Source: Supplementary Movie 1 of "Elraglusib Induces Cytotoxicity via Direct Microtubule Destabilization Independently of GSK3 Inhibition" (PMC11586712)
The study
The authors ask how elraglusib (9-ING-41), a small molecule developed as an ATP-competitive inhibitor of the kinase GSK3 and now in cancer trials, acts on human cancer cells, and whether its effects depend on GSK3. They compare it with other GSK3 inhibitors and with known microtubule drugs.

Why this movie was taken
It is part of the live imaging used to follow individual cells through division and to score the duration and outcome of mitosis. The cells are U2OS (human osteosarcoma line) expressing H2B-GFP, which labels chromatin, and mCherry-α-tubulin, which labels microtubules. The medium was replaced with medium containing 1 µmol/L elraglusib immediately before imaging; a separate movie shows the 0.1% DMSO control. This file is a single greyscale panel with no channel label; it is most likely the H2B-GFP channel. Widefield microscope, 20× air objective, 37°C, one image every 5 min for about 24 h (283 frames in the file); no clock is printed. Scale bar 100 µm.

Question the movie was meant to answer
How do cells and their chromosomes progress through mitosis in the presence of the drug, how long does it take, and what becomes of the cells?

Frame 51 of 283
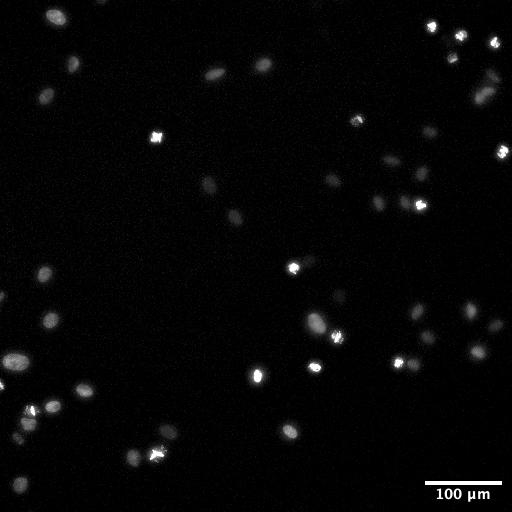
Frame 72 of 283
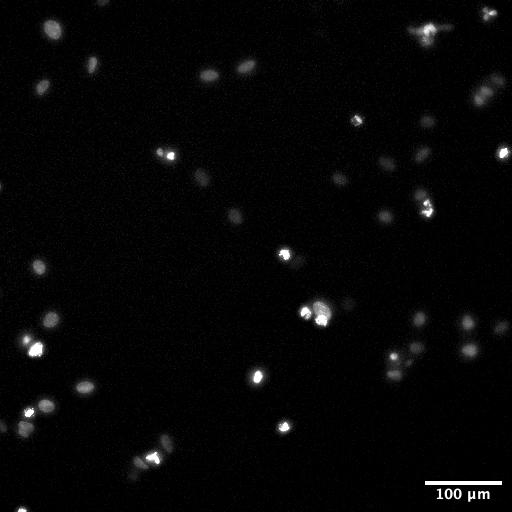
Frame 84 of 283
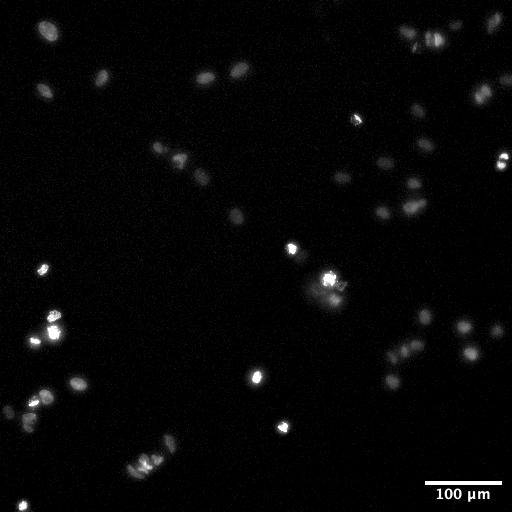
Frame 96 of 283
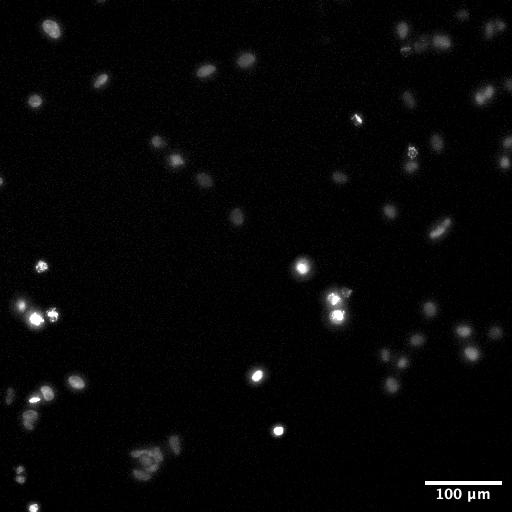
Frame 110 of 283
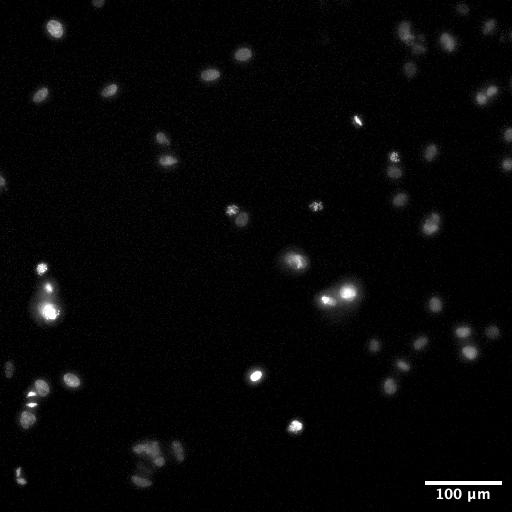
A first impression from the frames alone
Touching cells enter mitosis at different times but leave it nearly together. In the central trio, the cells condensed at about frames 33-41, by 49, and at about 72-73, a spread near 3 h. All their chromatin then dimmed and scattered between about frames 146 and 162. The left-hand dense mass (condensed about frame 72) and its two neighbours (about 84) broke up together around frames 170-186. The upper-central pair condensed about an hour apart, yet all three of its compact bodies decondensed together around frames 235-242. If each cell exited on its own arrest clock, entry order should be kept. Concerted exit could mean shared cytoplasm (fusion or open bridges, so that cyclin B loss spreads), related sister cells, or a common local cue. Two pairs did not exit together, so the effect may be limited to some contacts or be chance.

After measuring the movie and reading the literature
Touching arrested cells rarely leave mitosis together
In one movie of cells held in division by elraglusib, one cluster and one pair of touching cells finish close together, but only 5 of 16 scorable pairs finish closer together than they started, the same share as cells that do not touch.

What could not be tested comes first: there is no replicate drug movie, the DMSO control does not arrest, and this file has no membrane, tubulin or cyclin B signal. Cause is therefore untested. The scoring is manual, unblinded and from one field.

The reader saw touching arrested cells enter mitosis hours apart and leave together. In 16 scorable pairs within touching clusters, 5 leave closer together than they entered; among 153 comparable non-touching pairs, 47 do (31% each). The five come from only two places.

The central cluster is one. Entries at about 40, 49, 71 and 83 precede exits between about 136 and 152. This is tight, and the late entrant is among the first out, but the exits span more than an hour and the dimming at 146-162 is mostly later decondensation. Overlap makes the identity of one early leaver an inference; swapping identities does not alter the overall test.

The left pair is the other: entries at 70 and 83, break-up at 172-173. Its third touching cell had divided five hours earlier, at 112-114, while a separate cell 60 µm away, entered at 83-84, left at about 170. Contact is thus neither sufficient nor needed for that timing.

The upper pair does not fit the claim. Its cells divide at 208 and about 230-237, further apart than they entered. Its three compact bodies are two daughter masses and one arrested cell, and their shared dimming is decondensation. The reader's two counterexamples are confirmed as discordant, by at least 43 and at least 27 frames, and further pairs differ by 34 and at least 81.

Arrest lasts 32-102 frames in 37 scored cells, agreeing with Fig 2A. Shuffling these durations among cells with similar entry times gives a mean exit gap of 34.3 frames against 28.9 observed for all 17 pairs (p=0.17), and 29.0 against 39.3 without the central cluster (p=0.96).

Evidence against this reading: the central cluster alone gives p=0.005, tests on uncensored pairs give 0.007-0.03, and one matched median test gives 0.04. The first was selected because it looked tight; the second group discards discordant pairs. They leave a weak lead, not a rule.

The source paper reports variable arrest and slippage, and no neighbour analysis was found. Synchronous anaphase is known in fused mammalian cells, but fusion is not shown here. Independent variable clocks, with occasional coincidence, suffice.

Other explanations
(1) Shared cytoplasm in the central cluster or left 70/83 pair (fusion, open bridge). For: tight exits (central p=0.005 post hoc; left pair within about 1 frame); fused mammalian cells are reported to enter anaphase synchronously. Against: nuclei were separate and well apart before rounding; chromatin masses mostly stay distinct; the third left cell exits about 5 h earlier. Not testable with one chromatin channel. About 7%.
(2) Sister cells with similar clocks. For: upper-right pair condenses and exits within about a frame (20 to 55). Against: cannot by itself explain closing a large entry gap; births precede the movie. About 5%.
(3) General contact or local cue. Against: 11 of 16 scorable pairs; several touching pairs exit more than 2-3 h apart. About 3%.
(4) Focus and overlap misread as exit. Seen to explain part: upper pair's joint dimming at 235-242 follows separate anaphases, and central masses overlap. As the whole account about 5%, since the left pair's break-up is real.

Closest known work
Nearest: PMC6602339 (opened by passages). Its introduction says both spindles of fused mammalian cells enter anaphase synchronously (citing Heasley 2017, not opened); in binucleate yeast most are asynchronous. Same: exit synchrony between spindles. Differs: proven fusion, no arrested separate cells. PMC3006339 (opened by passages): variable timing and fate in mitotic arrest, with cyclin B loss to a threshold; no neighbour test seen. PMC5997697 (opened by passages): arrest times follow gamma distributions; no neighbour test seen. PMC12550545 (opened by passages): review of mitotic duration. Searches found no direct test of touching arrested cells. Left as new: nothing established; one tight cluster as a lead.

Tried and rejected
Automated tracking alone broke when cells touched or defocused; events were read from strips and crops. The first pair list (14) left out two central pairs that favour the claim and one left pair that opposes it; all three were added (17 pairs). Uncensored-only tests (p=0.007, 0.025, 0.03) are reported but not relied on, because they drop pairs whose second cell is still arrested. Component counting did not time exits well because of saturation. First upper-pair crops missed the cells; repeated in a check. Left out of scoring: the bright never-dividing body beside a faint cell, the third upper-right cell with uncertain entry (exit about 64-66 against 55 for its neighbours), and a top-edge pair that leaves the field while still arrested.

